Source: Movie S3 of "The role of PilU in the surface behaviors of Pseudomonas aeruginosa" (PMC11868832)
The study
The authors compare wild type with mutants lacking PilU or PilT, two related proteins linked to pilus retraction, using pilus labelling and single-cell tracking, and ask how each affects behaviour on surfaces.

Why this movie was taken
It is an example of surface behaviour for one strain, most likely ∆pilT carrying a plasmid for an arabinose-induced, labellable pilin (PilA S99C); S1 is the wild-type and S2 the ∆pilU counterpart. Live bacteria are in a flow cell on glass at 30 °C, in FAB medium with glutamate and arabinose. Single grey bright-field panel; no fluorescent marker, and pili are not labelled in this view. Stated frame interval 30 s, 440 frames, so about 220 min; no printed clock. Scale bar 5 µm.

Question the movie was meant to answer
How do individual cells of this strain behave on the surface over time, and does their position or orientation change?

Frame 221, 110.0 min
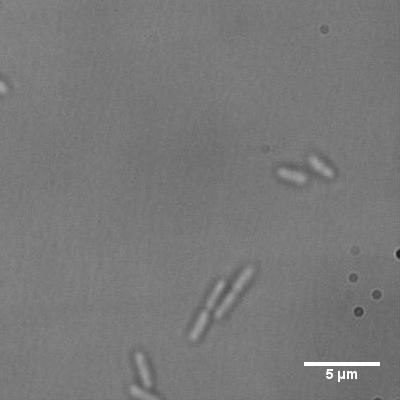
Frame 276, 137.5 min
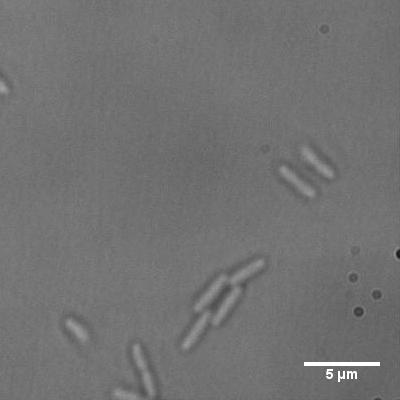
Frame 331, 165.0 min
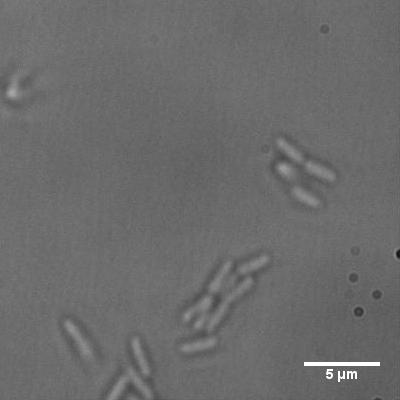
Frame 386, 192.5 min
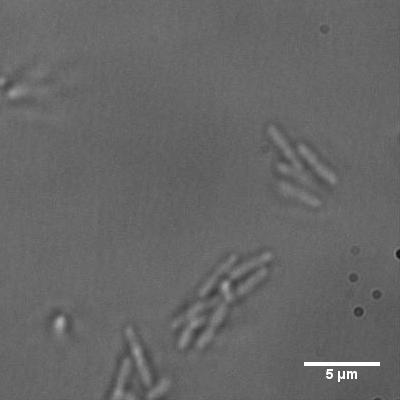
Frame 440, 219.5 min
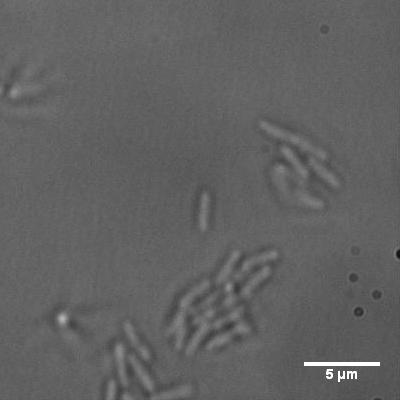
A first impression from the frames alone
Upright cells appear at four separate sites only late in the movie, after more than two hours of almost entirely flat growth. In the frames, clearly legible cells lie flat through about 137 min. The edge cell then turns compact and bright at about 144-150 min, a newborn stands at 162.5 min, the newcomer rises at 172 min and looks upright from about 181.5 min, and a bright compact cell shows in the central group by 188 min. The fixed specks look equally sharp throughout, which argues against a simple focus drift. Established knowledge: P. aeruginosa can stand and walk upright using type IV pili. Inference: the cells may undergo a shared, time-dependent change, such as weaker side-wall adhesion in later generations, accumulated pili at poles, or a change in flow or chemistry. If this is the pilT mutant, what lifts a cell without normal pilus retraction is open. More cells late also means more chances to see tilting.

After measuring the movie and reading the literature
Bacteria tip upright late, as numbers grow
In this film of surface-grown Pseudomonas, three cells clearly tip up on one end, all after about 140 minutes, but with so few events the late timing cannot be told apart from what growing cell numbers alone would give.

What cannot be settled comes first: the strain is unlabelled, there are no z-stacks, and 3 secure events in one field cannot distinguish a timed change from rising numbers.

The sighting is largely right. Normalised peak brightness stays at or below 0.337 through frame 280, crosses 0.40 at frame 287 (143 min) and reaches 0.73. Fixed specks stay nearly as sharp, and one cell flips while its neighbours stay sharp, so focus is not the cause. Of the 4 named sites, 3 are secure: the edge cell, tilted rather than upright, one separated-group cell, and the newcomer. The central spot may be an overlap, as some bottom-group spots are.

The posture is often brief. The separated-group cell stands in single frames and lies down between. The newcomer shrinks to an aspect ratio of 1.3 for one frame and returns to 5.5; later its length halves and the remainder stays bright and strongly tilted. One pole seems held and the other free; that is inferred.

Is the lateness special? Cell area rises tenfold, and 36.1% of area-time precedes the first event; the chance that all 3 secure events are late is 0.26. The second long movie, s007, repeats the pattern: 0 early events, the first at frame 288, chance 0.16 for 3 events. Combined, 0.18; counting every ambiguous event as real and independent, 0.037. Also against my reading, the two first events fall within a minute of each other (143 and 143.5 min). A shared change is therefore neither shown nor excluded. I had leaned on division as the trigger, but only 3 of 5 onsets with readable history follow it closely, with no chance level computed.

The paper scores standing cells for wild type and ∆pilU (Figs 2F, 4). For ∆pilT it reports no retraction, pili mostly at one pole (Fig 1B), and about 0% standing at the colony edge on agar. I found no report of ∆pilT cells standing on glass. Polar adhesion with daughter rearrangement is known in P. aeruginosa (PMC5856753).

What is left as new is narrow: if the strain is ∆pilT, 3 cells tilt up without observed pilus retraction. Needed: confirmed strains, many fields, per-cell and per-division scoring, z-stacks, and pilA and flagellum mutants.

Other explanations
1. Shared time-dependent change (weaker side adhesion, pilus build-up, flow or chemistry): about 25%. For: 0 early events in 2 of 2 long movies, near-identical first times (143 and 143.5 min). Against: unsynchronised onsets, most cells flat, P = 0.26 in the main movie and 0.16 in s007 for secure events; flow stated constant at 3 ml/h. Not excluded.
2. Focus drift or display change: under 3% (autofocus in Methods). Background fell from 154 to 99 but brightness was normalised.
3. Overlap mistaken for upright: true for at least part of the bottom group, possible for the centre; excluded for the isolated newcomer and the separated-group cell. In s007 the 353 spot is also an overlap with a tilted cell.
4. Pilus-retraction touch-upright (the paper's mechanism): about 10%, higher if the strain is not ∆pilT. The newcomer tilts with no visible neighbour in contact; the others have neighbours.
5. Crowding into a second layer: possible for the centre, not for the newcomer.

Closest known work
PMC11868832 (source, opened): same organism and set-up; upright cells in WT and ∆pilU after collisions. Left over: standing in the presumed ∆pilT strain on glass, and onset time.
PMC5856753 (opened at key passages): nearest outside paper. Polar adhesion in E. coli and P. aeruginosa, daughter rearrangement after division, second-layer onset depending on cell number and adhesion force. Differs: gel-confined cells, no pilus-motor mutant, no tilting of free cells under flow in the passages read.
PMC5515259, PMC9075953, PMC12607626: abstract openings only, leads not tests.

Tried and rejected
Focus drift; repeated frames; counting every bright spot as upright. My earlier draft put the first s007 upright cell at 312 and called division the usual trigger: checking the one-frame crossings showed a true end-on cell at 288, and only 3 of 5 readable onsets follow division closely. Of the s007 one-frame crossings, 288 is real and 353 is an overlap; 365 and 366 were not resolved. Thresholds differ (0.40 main, 0.55 s007) because flat s007 cells reach 0.52. Area is only a proxy for cell number; cells and divisions were not counted one by one, and lineage-mates are not independent.

